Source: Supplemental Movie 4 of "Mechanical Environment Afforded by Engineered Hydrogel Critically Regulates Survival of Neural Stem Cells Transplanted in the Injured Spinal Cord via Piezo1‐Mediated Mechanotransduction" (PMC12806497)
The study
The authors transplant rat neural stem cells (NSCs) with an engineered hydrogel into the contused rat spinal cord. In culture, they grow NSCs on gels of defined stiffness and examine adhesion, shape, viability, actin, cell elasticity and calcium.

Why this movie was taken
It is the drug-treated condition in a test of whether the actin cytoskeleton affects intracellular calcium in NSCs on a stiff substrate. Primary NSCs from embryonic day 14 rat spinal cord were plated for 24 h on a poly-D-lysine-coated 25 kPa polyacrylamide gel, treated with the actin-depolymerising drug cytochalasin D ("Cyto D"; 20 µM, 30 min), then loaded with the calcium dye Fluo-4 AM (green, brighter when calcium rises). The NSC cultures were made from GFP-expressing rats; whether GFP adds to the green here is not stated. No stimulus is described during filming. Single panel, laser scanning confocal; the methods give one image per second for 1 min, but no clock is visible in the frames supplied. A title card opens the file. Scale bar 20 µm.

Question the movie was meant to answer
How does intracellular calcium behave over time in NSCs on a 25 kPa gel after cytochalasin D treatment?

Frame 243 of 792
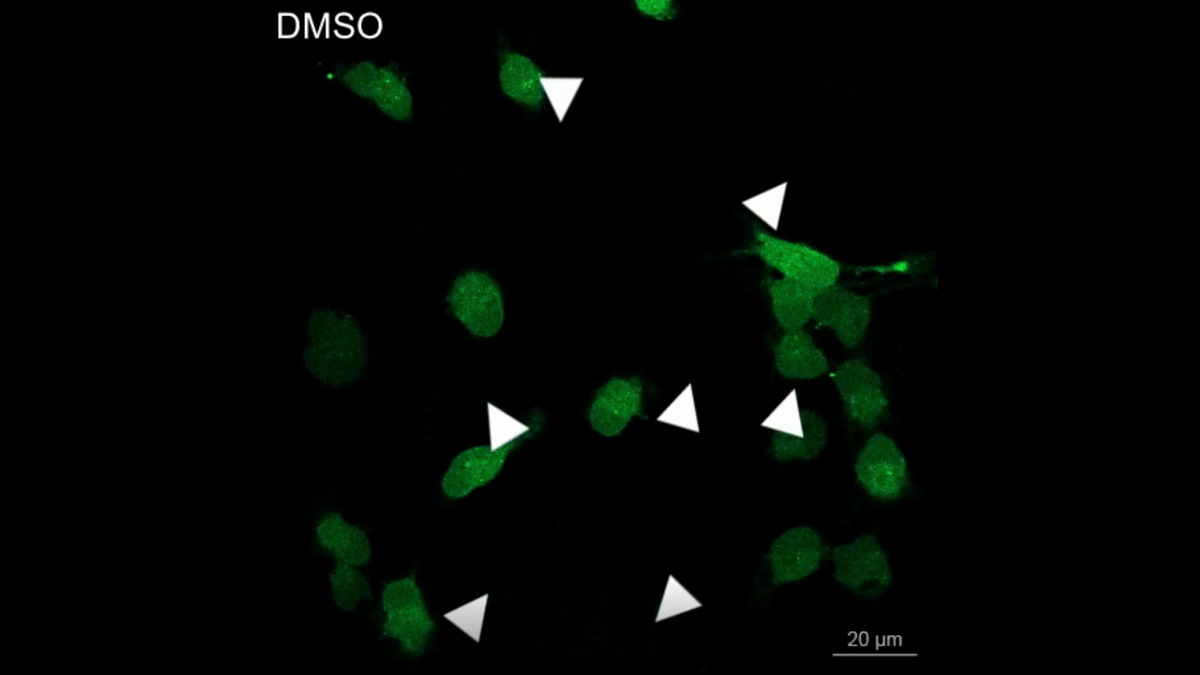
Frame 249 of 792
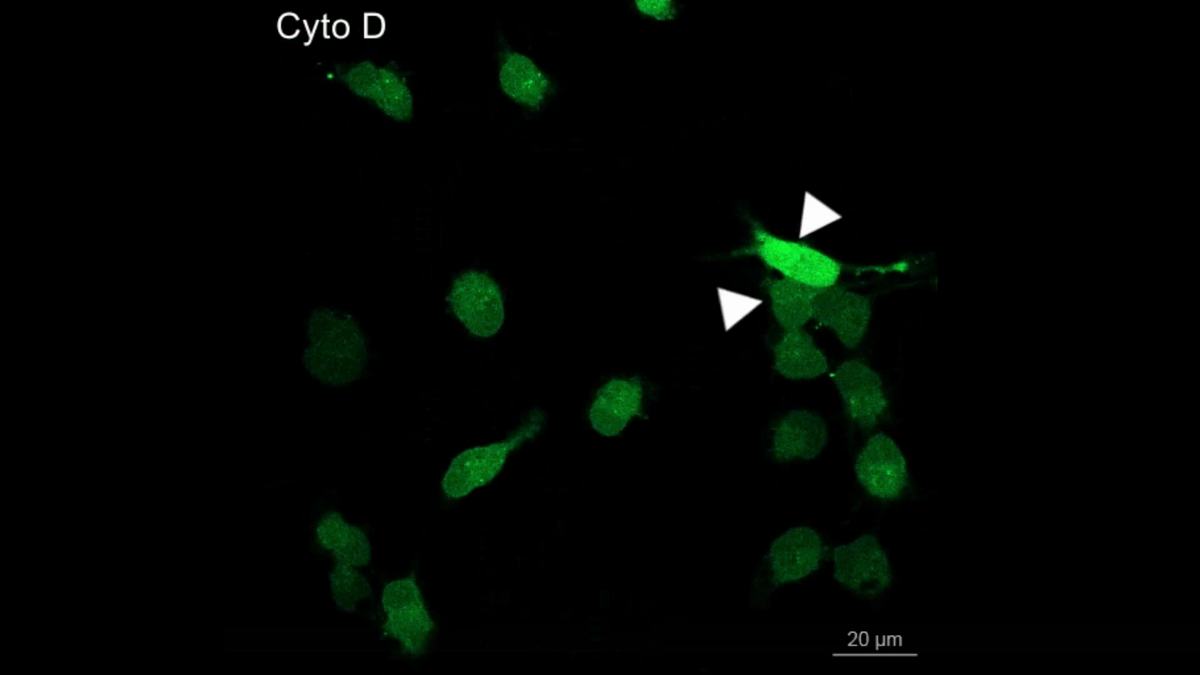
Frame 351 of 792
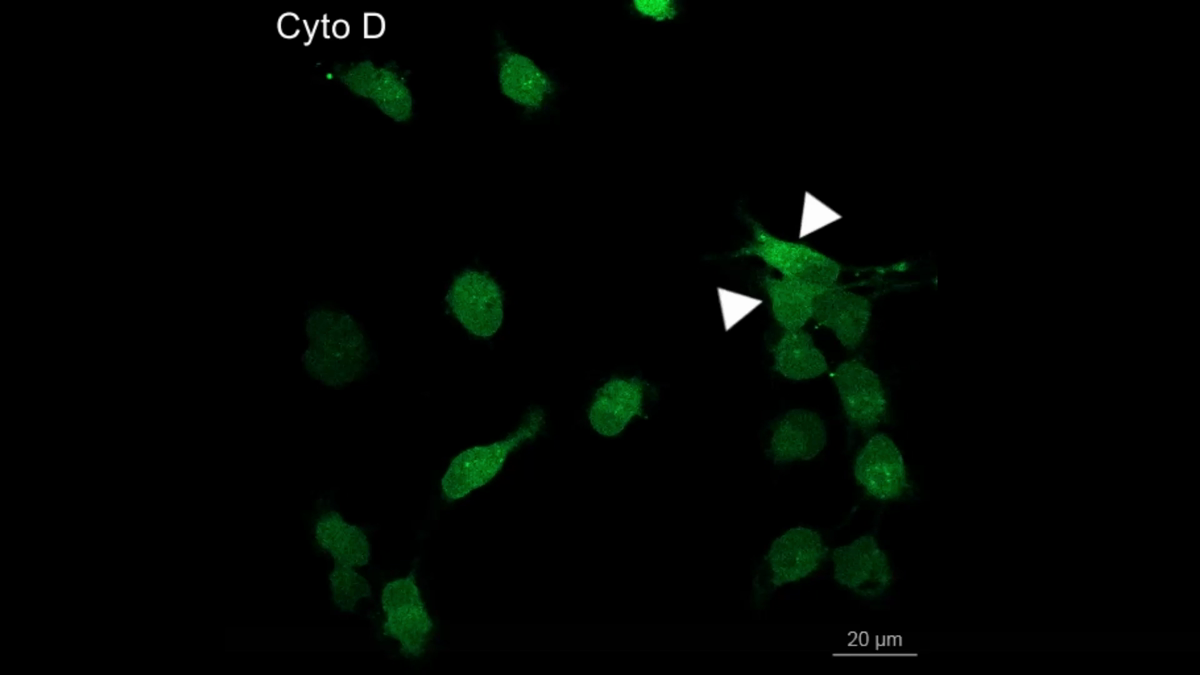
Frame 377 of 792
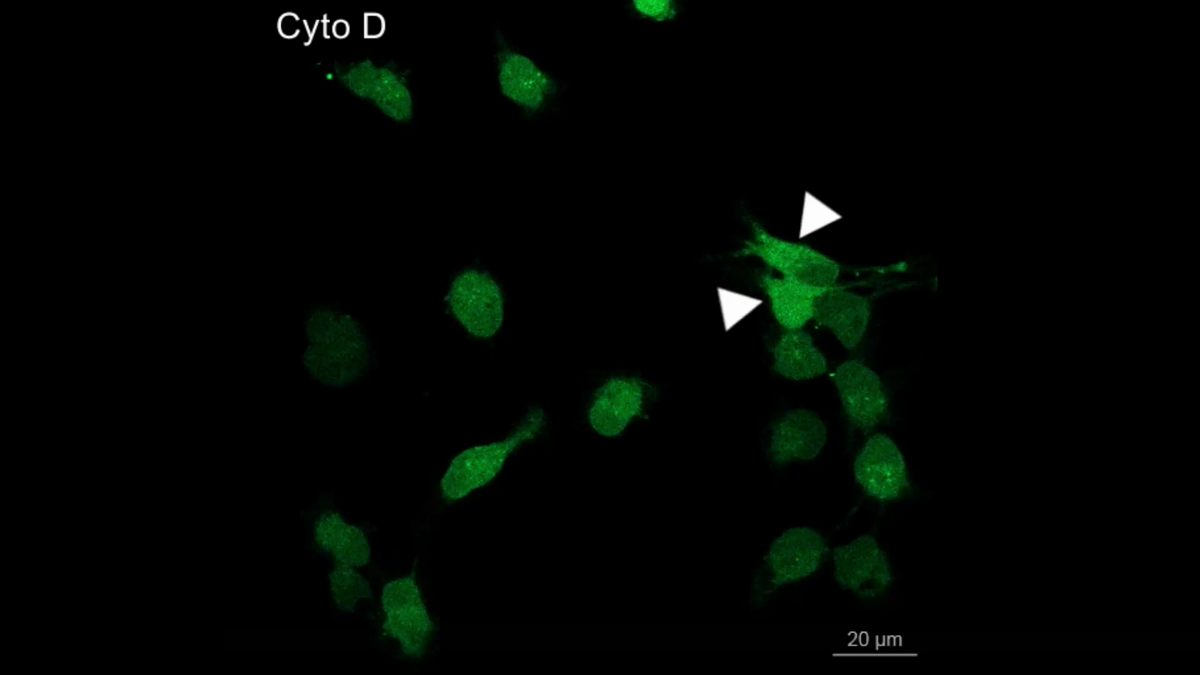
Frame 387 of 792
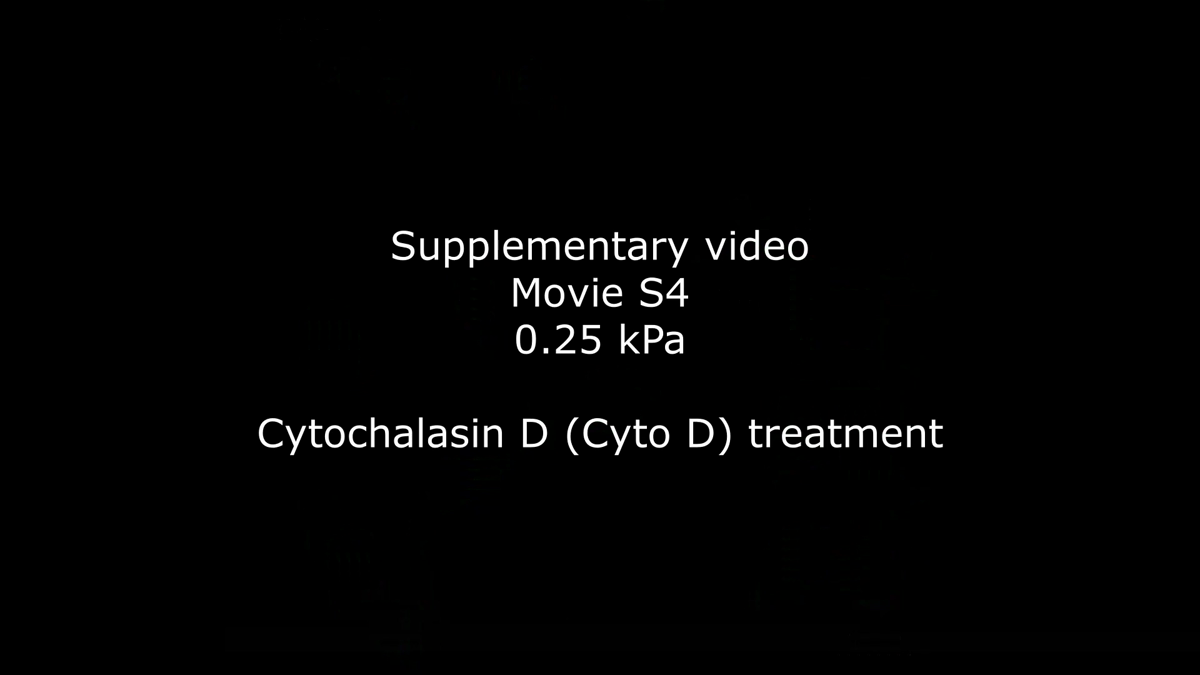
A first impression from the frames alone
A large calcium surge under cytochalasin D seems to start in a thin process and reach the soma later. Seen: in the full-rate notes a thin process brightens about fourfold 15–20 µm from the soma, then along the stretch leading to it; the soma climbs one or two images later and surges just before the clip ends. The sheets show the soma low at 351 and raised at 377. Known: local entry can propagate by regenerative store release, IP3 or depolarisation. Inference: a protrusion can still act as trigger after actin disruption, so the remaining activity may begin at a site that survives the drug, for example one supported by microtubules. This goes beyond the background's question of how much calcium activity remains. Caveats: one cell, the process crosses others, and about one image per second cannot give a speed.

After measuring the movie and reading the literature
Calcium rises in a process before soma
In one neural stem cell treated with an actin-disrupting drug, calcium rose first in a thin process about 20 µm from the centre of the cell body, then along the process, and had begun to fall there while the cell body started its own surge; no other cell showed this whole sequence, and cause was not tested.

First, what is missing. The process was not labelled, nothing was blocked, and process-first surges were not counted blind across the movies. The order of events is therefore seen in one cell, and cause is untested.

Cytochalasin D lowers the share of neural stem cells that show calcium surges on a stiff gel. In the second arrowed cell a remaining surge has a clear order. A thin process about 20 µm from the soma centre reaches 1.8, 3.6 and 4.0 times baseline at frames 353, 359 and 365. The inner stretch follows at 359-365. The soma reaches 1.10 at 365, 1.33 at 371, 1.53 at 379 and at least 2.9 at 385. The process has nearly halved by 371. Neighbours stay flat, and the lag of two to three images is too long for scan order. A small soma rise of 3-9% before 365 runs the other way and may mean a faint cell-wide rise came first.

The process probably belongs to this cell: at the end the soma surge runs without a break along the same path and covers about a third of the earlier process event. The outer half hardly lights again, so another cell's process remains possible.

It does not clearly repeat. Of three Cyto D cells measured, one shows the full sequence. Cell 1 has an outer process already falling in the first image, but its inner stretch rises with the soma. The third has a small rise one image before its soma. In untreated cells on plastic one outer bulb flashes before a soma surge, yet the inner process rises with the soma, the bulb flashes again later, and a neighbour rises too. In the DMSO clip a process flashes three times with no clear response in the two somata measured, though its own soma was not identified, and a star-shaped cell rises with or before its process. S3 was only inspected by difference images, and S5 was not tested.

So the observation stands for one cell. That the process acts as a trigger is possible, about even odds. Whether this order depends on the drug cannot be told. A site supported by microtubules has no evidence.

The paper uses whole-cell traces and does not report the order in Figure 5, the Methods or the captions; the supplementary images could not be viewed. The nearest paper opened, PMC6685976, shows local Piezo1 flickers in neural stem cells that need myosin force. What is left as new is one example of spread from process to soma under cytochalasin D.

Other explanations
1. Process of another cell, perhaps beyond the right edge, touching cell 2. For: crossing strands, image edge near x 940, outer half barely re-lights. Against: continuous path re-lights with the soma. 20-25%.
2. Chance succession of two events. For: isolated process flashes in DMSO; no other cell shows the inner stretch lighting in between. Against: in this cell it does, one image later. 20-25%.
3. Common cause that acts faster in a thin process. For: small early soma and left-side rises. Against: the left protrusion rises late (752,243: 1.09x at 371, 1.54x at 375), though a local stimulus could still do this. About 20%.
4. Artefact (drift, focus, compression, scan order, cross-fade). Against: flat neighbours, lag of several images, event far from the cross-fade. Under 5%.
These overlap with the likelihood of a causal role and are not meant to sum to one.

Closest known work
Nearest opened: PMC6685976. Local spontaneous Piezo1 calcium flickers in human neural stem/progenitor cells and fibroblasts, near force-producing adhesions, reduced by blebbistatin and ML-7. Same: local spontaneous calcium events in neural stem cells. Differs: TIRF at the cell base; no process-to-soma sequence in passages read. Left as new: one example of outer process, inner stretch, soma under cytochalasin D.
PMC8534573 (opened): rat cochlear nucleus neural stem cells, oscillations counted separately in soma, axons, dendrites and growth cones; no order or actin drug in passages read.
PMC11790904 (opened): membrane tension from leading-process extension opens Tmem63b, calcium influx, soma movement; transients widely distributed.
PMC10564127 (opened): microdomain and whole-cell transients in zebrafish satellite glia.
PMC11012558 (opened, a check, review): calcium waves between radial glia.
Abstracts only: PMC8806189, PMC10709653, PMC3907062. A growth-cone-to-soma wave in migrating neurons is recalled, not found.

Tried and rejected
Drift, focus, gain: rejected. Cross-fade at 243: neighbours are already at steady values and the DMSO cell is gone.
Cell 1 as a repeat: withdrawn as support. Its outer process is high in the first image (135, rest about 62) and falls, but its rise is not seen, and the inner stretch (tp870: 15, 18, 27, 29) rises with the soma, not before it.
Third Cyto D cell: weak. Process 22.9>26.4 at 287 (earlier range 19-23), soma 104.6>115 at 293: one image, small. First ROIs missed the cell.
S2 repeat: narrowed. Bulb 12>52>24>11, then soma 58>183; the inner process (5, 6, 3, 10, 14, 28) rises with the soma, one other ROI missed the process (0-1), the bulb flashes again at 120, and a neighbour rises at the same time.
DMSO flashes: the soma owning that process was not identified. The left soma stayed at 115-122; the right-hand ROI (33>39 over 159-171) may be at a cell edge, so a small late response is not excluded.
Speed: not given. My first version said the untreated cell made a drug-specific site unnecessary; that was too strong and is removed.

